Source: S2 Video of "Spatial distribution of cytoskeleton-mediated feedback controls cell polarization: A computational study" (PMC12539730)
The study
The authors use computer models, together with imaging of living cells, to study how the cytoskeleton feeds back on Ras signalling in motile cells. As part of this they film unstimulated cells of the social amoeba Dictyostelium discoideum and measure cell shape and displacement over time.

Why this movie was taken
Cells were sorted into three classes by their mean circularity (below 0.25, 0.25 to 0.45, above 0.45), and one example movie is given per class. This cell is from the middle class, called intermediate polarized. It expresses GFP-RBD (grey), the Ras-binding domain of Raf, which reports active Ras (RasGTP) at the membrane. Single-panel time-lapse confocal microscopy, 102 frames. The blue line is the cell's track, added with TrackMate in ImageJ; the whole track is drawn in both the first and the last frame. The magenta line around the cell is probably the segmentation outline, and the solid black area at the left is not explained. Frame interval and scale are not stated, and no clock or scale bar is visible.

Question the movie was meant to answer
How do the shape and position of a cell of this class change over time, and are the two related?

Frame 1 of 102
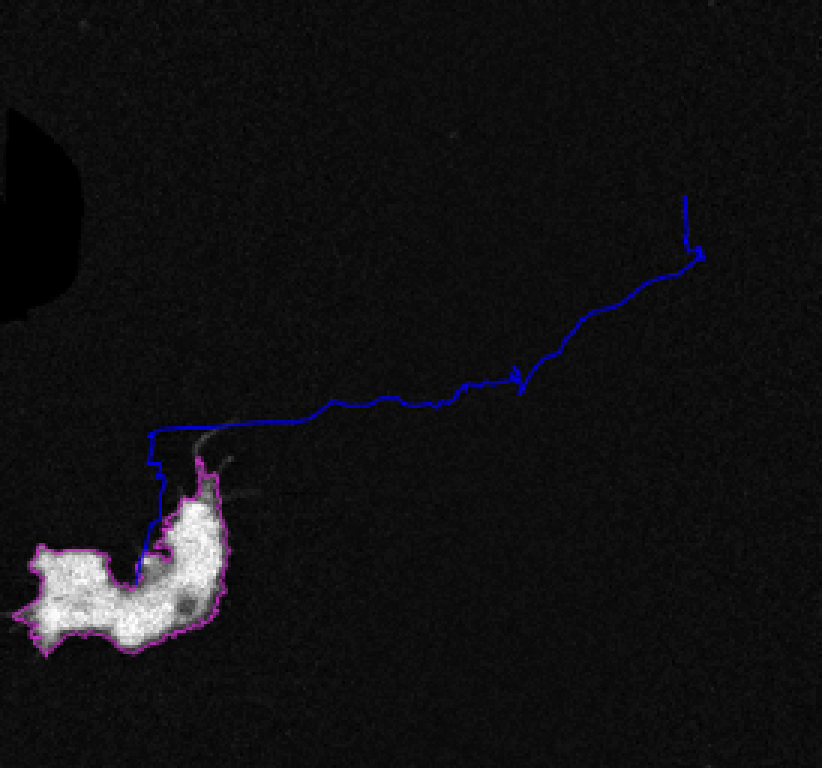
This Dictyostelium amoeba crawls without any applied chemoattractant, so its protrusions arise from its own signalling. Known from other work, Ras activates spontaneously in membrane patches, and RasGTP, partly through PI3K, drives branched actin assembly that pushes out pseudopods. Myosin II contracts the sides and rear, and the cytoskeleton feeds back on Ras, helping decide whether an active patch persists as a front or dies. GFP-RBD sits in the cytosol and moves to the membrane where Ras is active. The experiment asks whether a cell of middling circularity travels differently as its shape changes.

At the start, the cell is bent into a crescent with two broad arms, so it has no single settled front, and the arms are probably competing protrusions. The reporter fills the cytoplasm with no distinct rim at the membrane, so this frame does not show where Ras is active. A small reporter-poor spot in the bend is probably a vacuole, though a nucleus is possible. Thin processes from the tip of one arm could be filopodia or retraction fibres; only movement will tell. The track, already drawn in full, begins in the hollow of the crescent and predicts long, directed runs broken by sharp turns and tangled pauses.

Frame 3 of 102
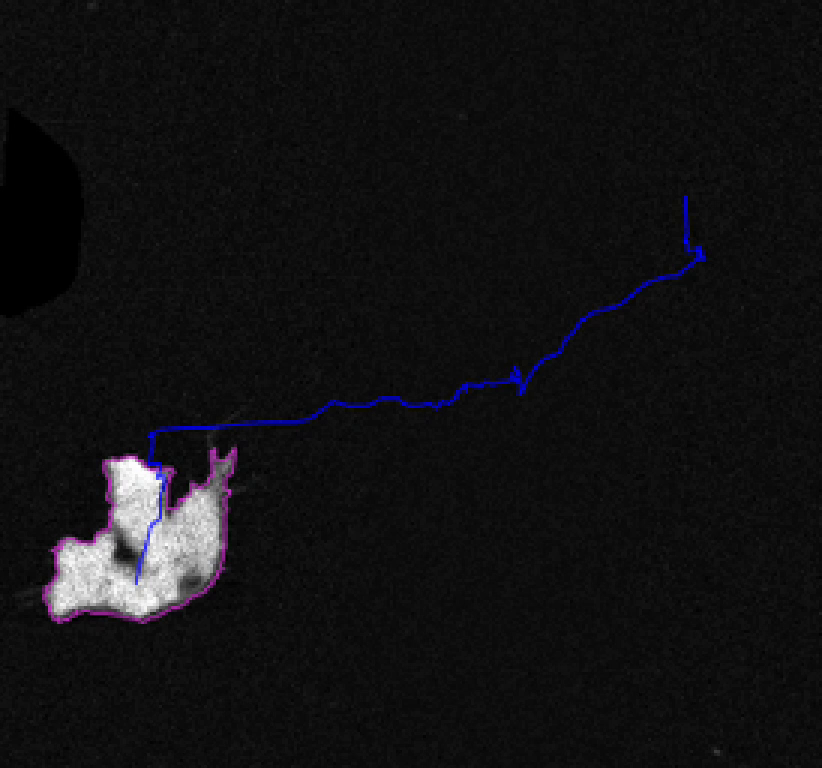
The cell breaks its stalemate by making a third protrusion: a broad pseudopod bursts from the hollow of the crescent and within two frames becomes a column as long as the older arms. The dim bulge seen there at the start, against the inner flank of the fibre-bearing arm, was probably its beginning. The gap at its base lies where the floor of the hollow was, so the pseudopod probably leaned across the hollow, met the opposite arm and trapped medium beneath it.

A new Ras patch driving branched actin is the likely cause, though pressure from myosin II contraction could help. The new lobe is the brightest part of the cell, but GFP-RBD fills it rather than lining its edge, so thick, organelle-free cytoplasm could explain the signal.

The side arm opposite the fibre-bearing one is shortening and the convex rear is drawing in, which fits those regions losing the competition. Faint strands remain outside the shrinking arm, favouring retraction fibres there. The new front points along the track's first leg, so this shape change probably sets the coming direction.

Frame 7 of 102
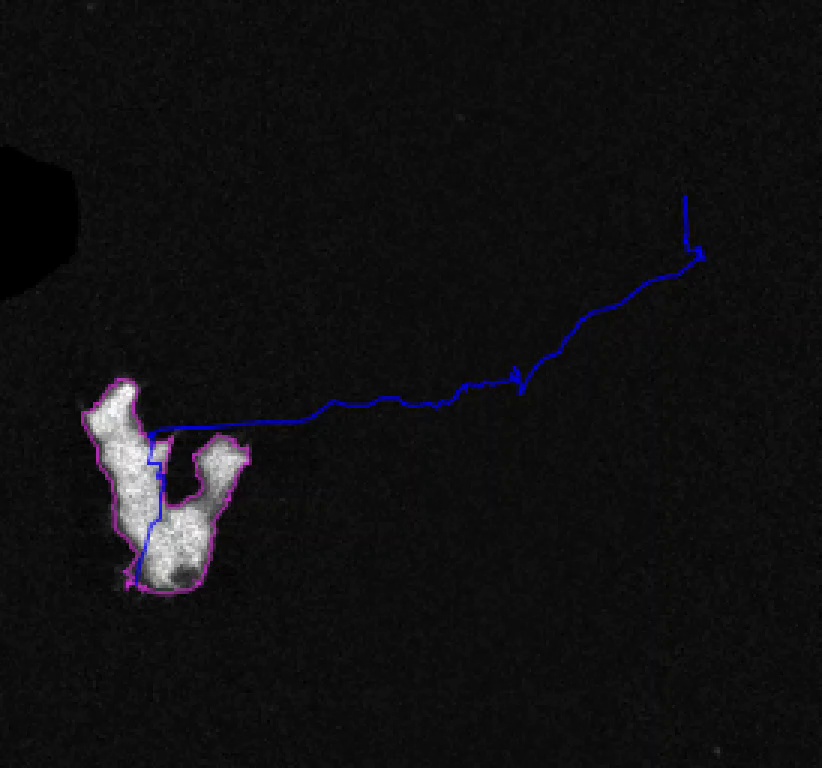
The cell resolves its three-way contest by giving up the side arm, which shrinks steadily and then, in the last frame, collapses to a short spiky remnant as the rear draws in. The central pseudopod had surged and then stalled, its tip bearing thin, filopodium-like spikes, and it advances again just as that arm empties. This timing suggests that contraction, probably by myosin II, pushes cytoplasm into the column, although renewed actin assembly at its tip could act alone. The gap at the column's base opened to the outside before the arm vanished, supporting trapped medium.

The fibre-bearing arm is not simply losing: its forked tip swells into a knob on a narrow neck, so those processes were more likely exploratory filopodia than retraction fibres. The cell is therefore a V with two rival fronts. GFP-RBD still fills both without a clear rim, so neither can be assigned more active Ras.

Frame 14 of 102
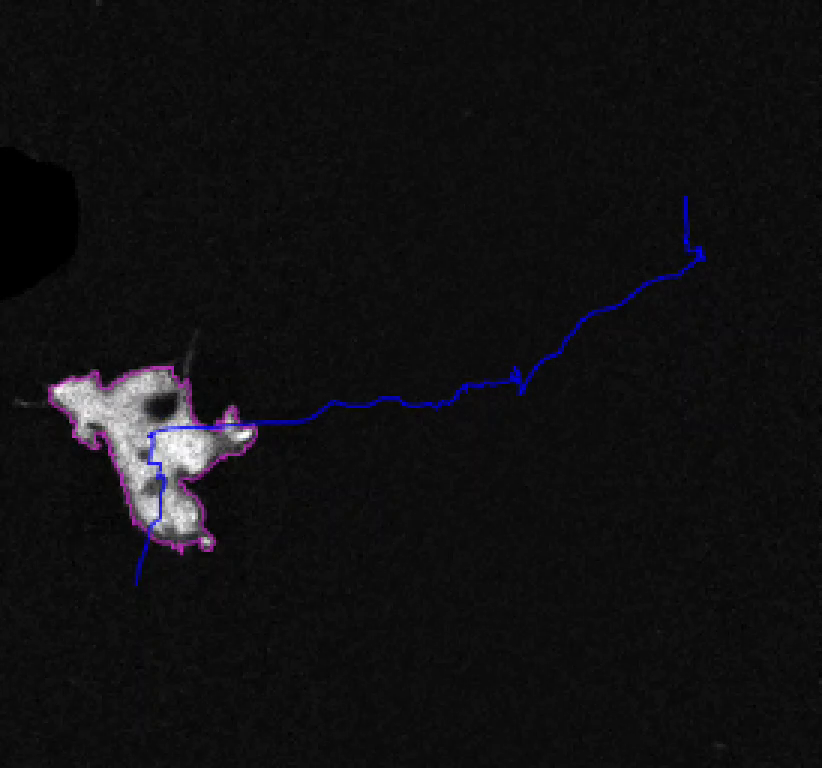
The cell swaps fronts again instead of letting either arm of the V win. A bud on the inner side of the column grows into a broad, spiky lobe while the opposing arm shrinks to a hooked stub, and the column's tip shortens and widens. Competition for limited cytoplasm, membrane tension or Ras and actin regulators could explain this exchange.

A large reporter-free space then appears exactly where the notch between column tip and lobe had been, closed outwardly by only a thin, dim rim. The cell has probably enclosed medium between two folds; Ras is known to drive such macropinocytic cups, but a contractile vacuole remains possible.

Later, a second protrusion leaves the column's end in the opposite direction, so the cell is stretched two ways as its rear draws up. It now lies near the track's first sharp turn, and the lobe points along the next leg. The lobe's tip brightens, but GFP-RBD still shows no continuous rim, so local Ras activation is only suggested.

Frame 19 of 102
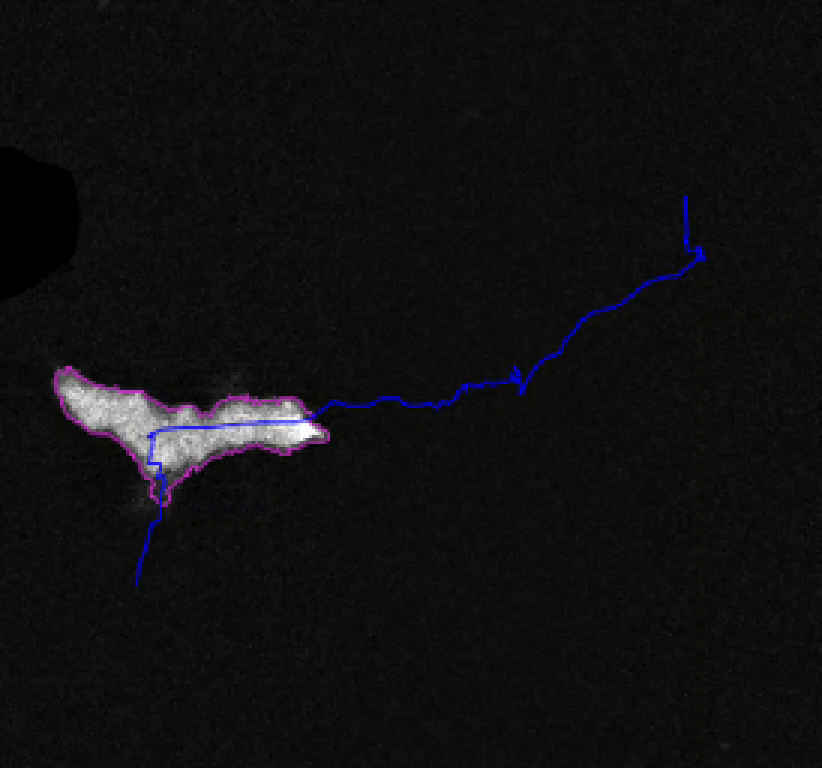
The cell is settling its tug-of-war in favour of the lobe, which lengthens along the track's next leg while the old rear drains to a small tail. The opposite arm competes at first, swelling and extending with a brief bright spot at its tip, then dims there and begins to pull back. As the rear empties, the cell becomes a long bar with two unequal ends, so its reshaping turns the axis of travel.

GFP-RBD now concentrates repeatedly at the lobe's tip, as a band across its blunt end and then a bright wedge. This is the best evidence so far for a persistent RasGTP patch driving actin, although folded membrane or thicker cytoplasm could contribute. Contraction at the rear probably supplies cytoplasm to the front.

The large reporter-free space opens outward into a notch, and its wall shrinks from a finger to nothing. It was therefore most likely a cup or fold that failed to seal, rather than a completed macropinosome or contractile vacuole.

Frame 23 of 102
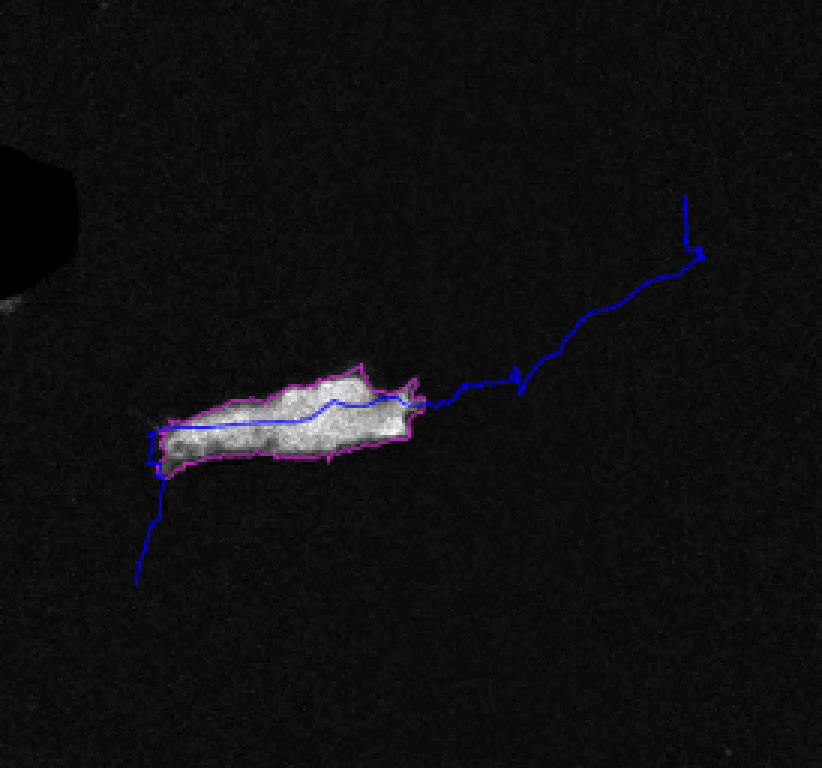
The cell has polarised: the opposing arm loses outright and becomes part of the rear, leaving one axis of travel. It shortens steadily, narrows to a blunt corner and is absorbed along with the old tail. Front and rear then advance by similar amounts, so the elongated cell now translocates instead of just stretching. Contraction by myosin II with release of adhesions probably drives the retraction, and a faint strand left behind the rear fits a retraction fibre.

At the front, GFP-RBD spreads from a wedge across a widened blunt edge, then resolves into two bright spots as the front divides into two lobes, both of which become spiky. This suggests that the RasGTP patch broadened and split, as pseudopods often do in this species, although thicker or folded cytoplasm remains possible. The lower lobe leads, but neither has been withdrawn. Reporter-poor spots in the rear are probably vacuoles or the nucleus.

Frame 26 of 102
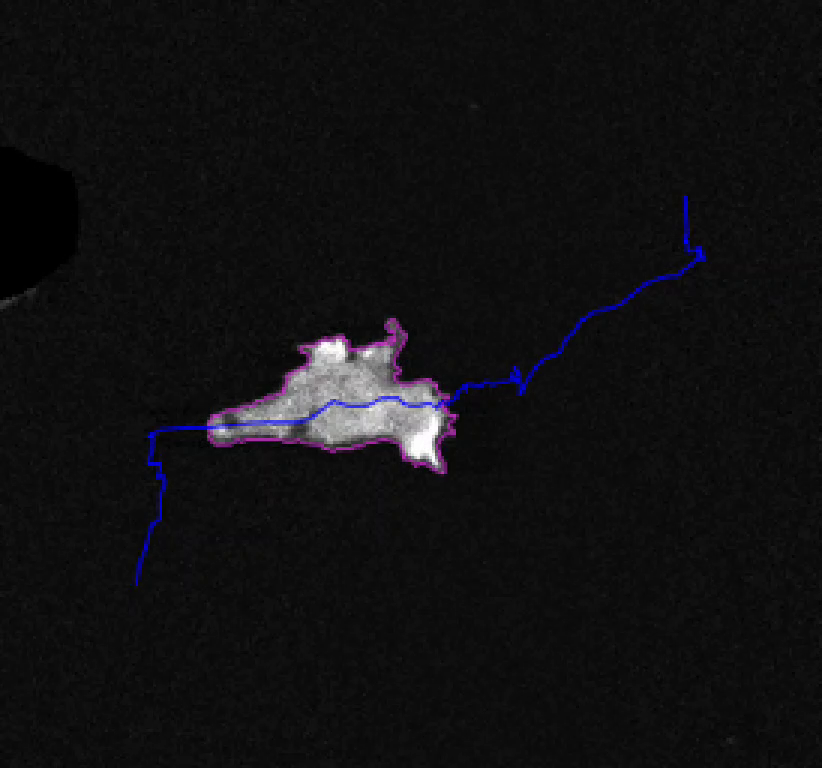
The cell's split front becomes two strongly marked, diverging fronts, while the rear keeps pulling in. GFP-RBD gathers first along the lower lobe's leading edge, then in a bright wedge as that lobe bends outward, while a smaller patch persists on the upper lobe as it pushes out to the opposite side. The edge-bound signal on both lobes makes two active Ras patches likely, although folded membrane or a change in focus could add to it. The cell body dims by about a tenth, as expected if reporter leaves the cytosol for RasGTP-rich membrane, but the cell's footprint grows by about a sixth over the same frames, so thinning would look the same.

A thin sheet fills the notch between the lobes, and a knobbed, filopodium-like process grows beside the upper patch with little reporter in it, so not every protrusion carries a Ras patch.

The rear narrows and advances further than the front, shortening the cell into a wedge; myosin II contraction probably feeds cytoplasm forward. The lobes pull sideways while the track runs between them, so their opposing pulls may partly cancel.

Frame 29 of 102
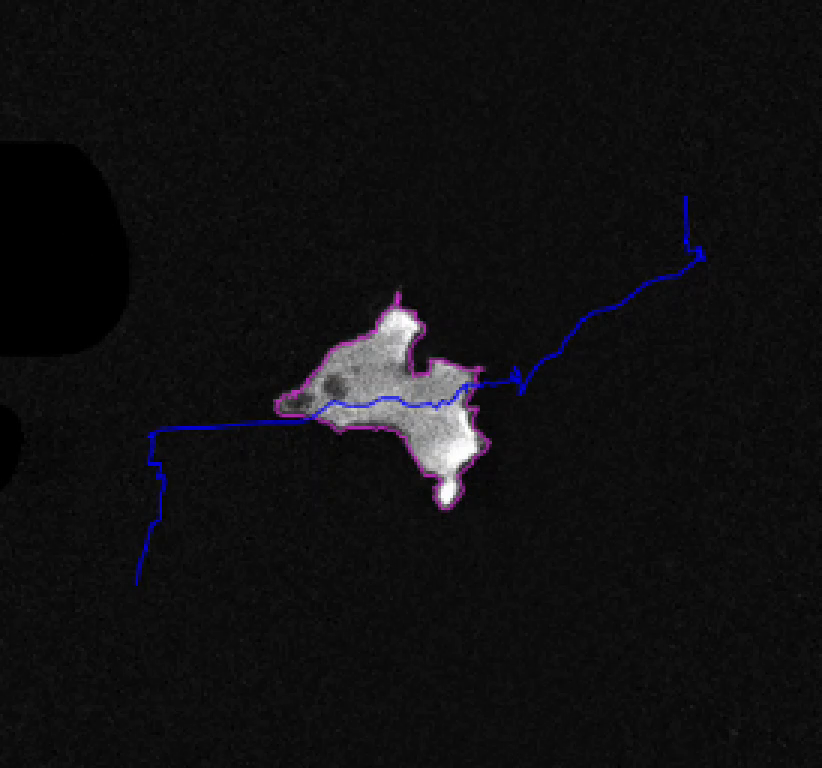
The cell is pulled into three prongs as its Ras activity moves between sites and its rear keeps draining. On the upper lobe the strong GFP-RBD patch fades within one frame, while a weaker signal beside the filopodium-like process brightens and pushes out as a new lobe carrying that process on its tip. The RasGTP patch therefore travelled along the membrane or was replaced by a neighbour, so the upper patch was less persistent than I suggested.

The middle prong, which points along the track, brightens only briefly at its tip, then dims and spreads into a spiky edge. The lower lobe holds its signal throughout, and its initially dim finger swells into a bright knob, though thick cytoplasm could add to that.

The tail shortens to a stub, probably by myosin II contraction, feeding the diverging fronts. A round reporter-free space becomes distinct behind them; a filling contractile vacuole is possible, as is a nucleus moving into focus.

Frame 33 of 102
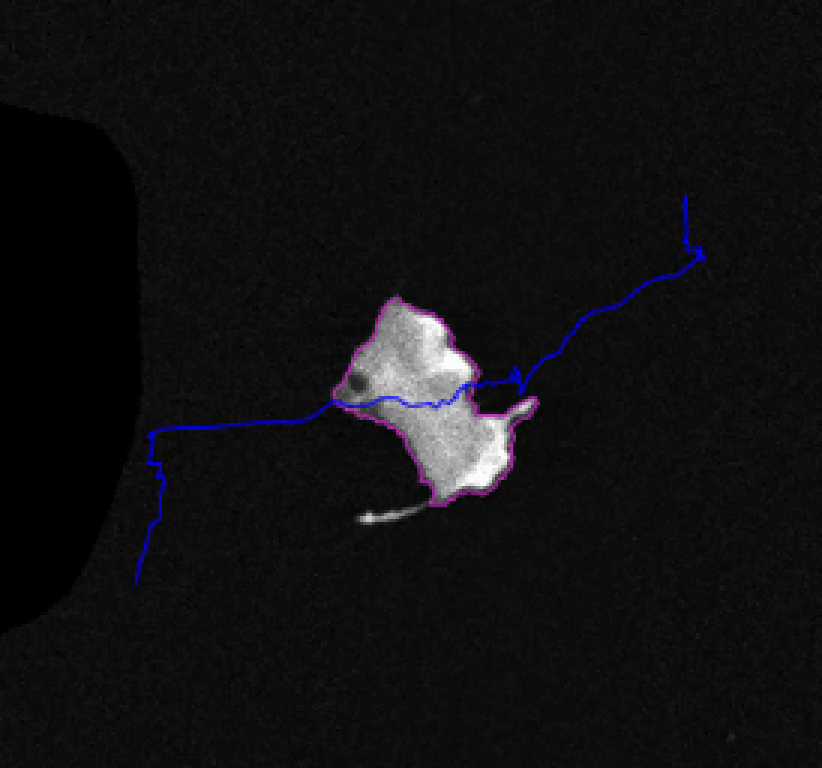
The cell is turning its splayed prongs into one broad, forward-facing front, because its Ras activity shifts from the prong tips to the edges between and beside them. On the upper lobe, GFP-RBD leaves the tip, runs down the inner flank and ends in the notch, which fills until the lobe and middle prong nearly merge. On the lower lobe, the signal spreads into a band along the leading edge, then thickens as that edge bulges. RasGTP is probably driving actin assembly along both stretches, though ruffled membrane may add brightness.

The lower lobe's knob loses out as a front: it stretches toward the rear as a thin whisker with a bright tip, while a finger grows forward from the opposite corner. The outline finally omits the whisker, so measured circularity would rise partly artificially.

The rear stub is absorbed, probably by myosin II contraction, leaving the cell short and wide. The round reporter-free space persists throughout, giving no sign of contractile vacuole discharge.

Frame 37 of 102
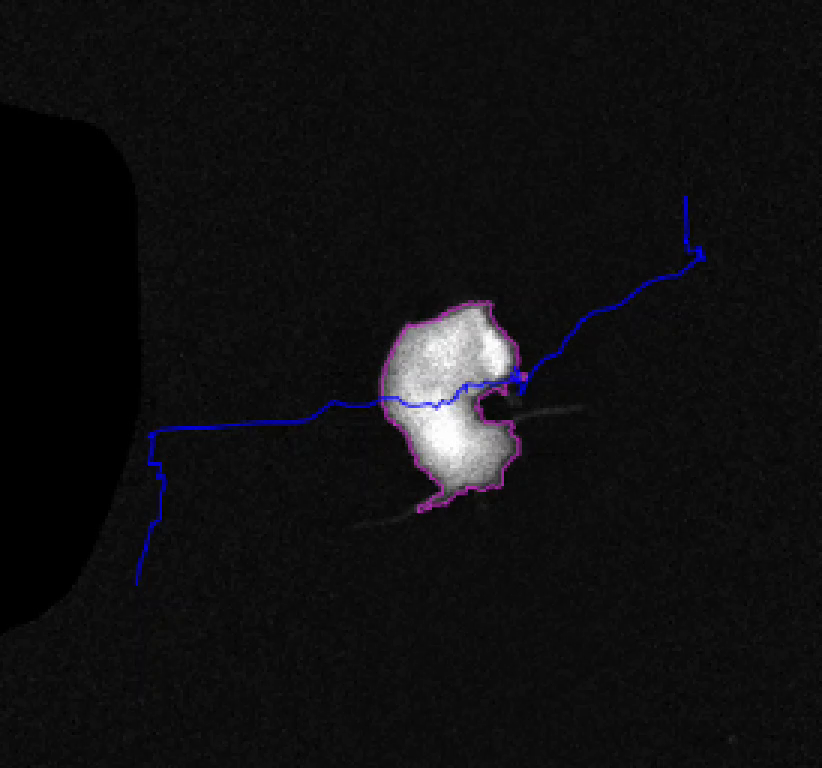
The cell resolves its two fronts in favour of the upper one, because Ras activity survives there and dies on the lower lobe. On the upper lobe, the separate GFP-RBD patches merge into one band along the forward edge, which advances and then contracts to a compact patch. The lower lobe's band fades over about two frames and its edge stalls.

The whole interior brightens meanwhile, in the upper lobe that keeps its patch as well as in the lower one, and the cell's total in-focus signal rises instead of merely being redistributed. Returning reporter may contribute, but the cell has probably also thickened or shifted into focus as it rounds up.

Probably helped by myosin II contraction, the upper rear rounds and moves forward, giving a compact bean. A thin, dim extension now curls from the upper lobe around the notch, possibly an early cup. The forward finger lengthens, then it and the rear whisker thin and dim to threads. The outline takes in both at frame 34 and drops most of them at the next, so measured circularity swings widely without a matching change in the body.

The round reporter-free space vanishes within one frame, so contractile vacuole discharge is possible, though the simultaneous brightening makes a change of thickness or focus equally likely.

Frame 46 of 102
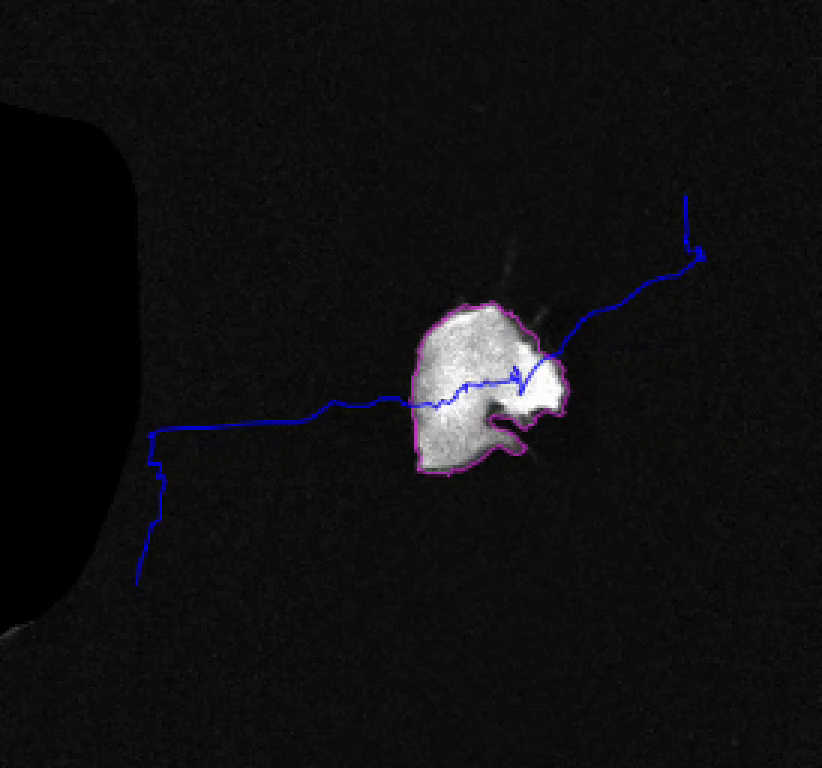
The cell pauses, losing one Ras patch before a stronger one fires beside it and restarts a front. On the upper lobe, GFP-RBD rounds into a spot set back from the edge, behind a dimmer margin, then fades as that edge stalls. The patch may have moved onto the cell's upper or lower surface, or marked a closing fold. A new bright bud then appears nearer the notch and swells within one frame into the cell's brightest lobe, as expected if spontaneous RasGTP activation triggered rapid actin assembly. The body does not dim as it grows, so thickness or folded membrane probably adds signal.

The lower lobe loses its brightness and rear whisker, while its forward thread rethickens at the base into a finger without strong reporter. The suspected cup at the notch disappeared early.

A small reporter-free space at the rear edge persists for several frames, then vanishes, consistent with contractile vacuole discharge or focus change. Despite this reshaping, the body advances little; the new lobe points toward the track's tangled turn.

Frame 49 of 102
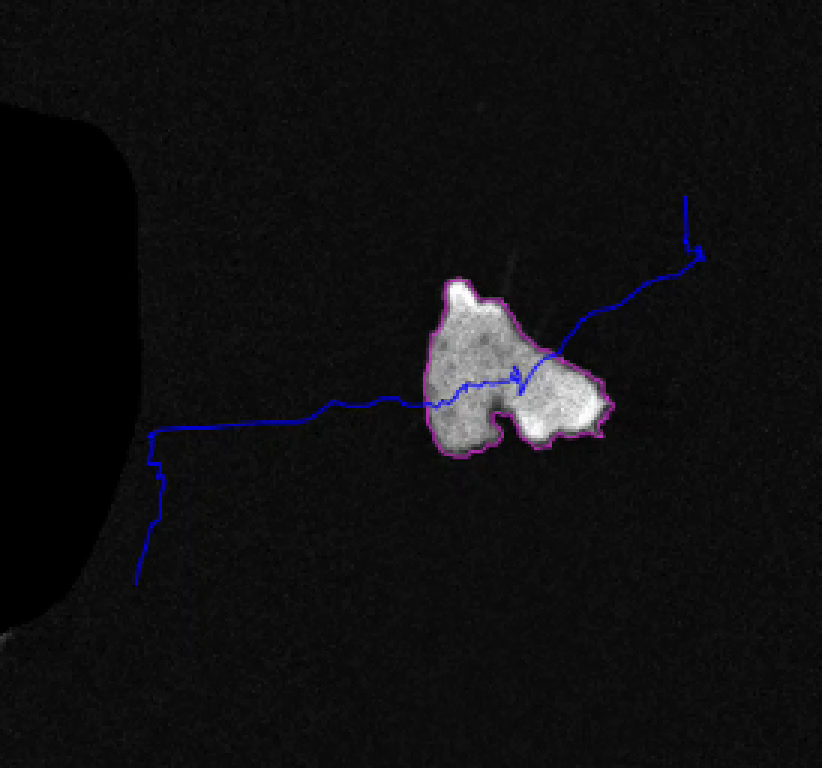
The cell commits to its new lobe but opens a rival front on the far corner of the upper lobe, so it is again pulled two ways near the track's tangled turn. A faint GFP-RBD band already lay along that corner; within a frame it sharpens to a bright point, then a knob grows from it and widens. Signal preceding protrusion fits spontaneous RasGTP driving actin assembly.

The new lobe lengthens behind a spiky margin, then its interior dims nearly to the level of the body while GFP-RBD remains in two patches, at its leading edge and its notch-side corner. The lobe has probably flattened as Ras activity split toward its margins. The body now dims too, which strengthens the case for membrane recruitment that I weakened earlier, though thinning could contribute.

The lower lobe's finger retracts into a rounded stump, and the rear draws in slightly. Small reporter-poor spots in the body, probably vacuoles, become visible as it dims.

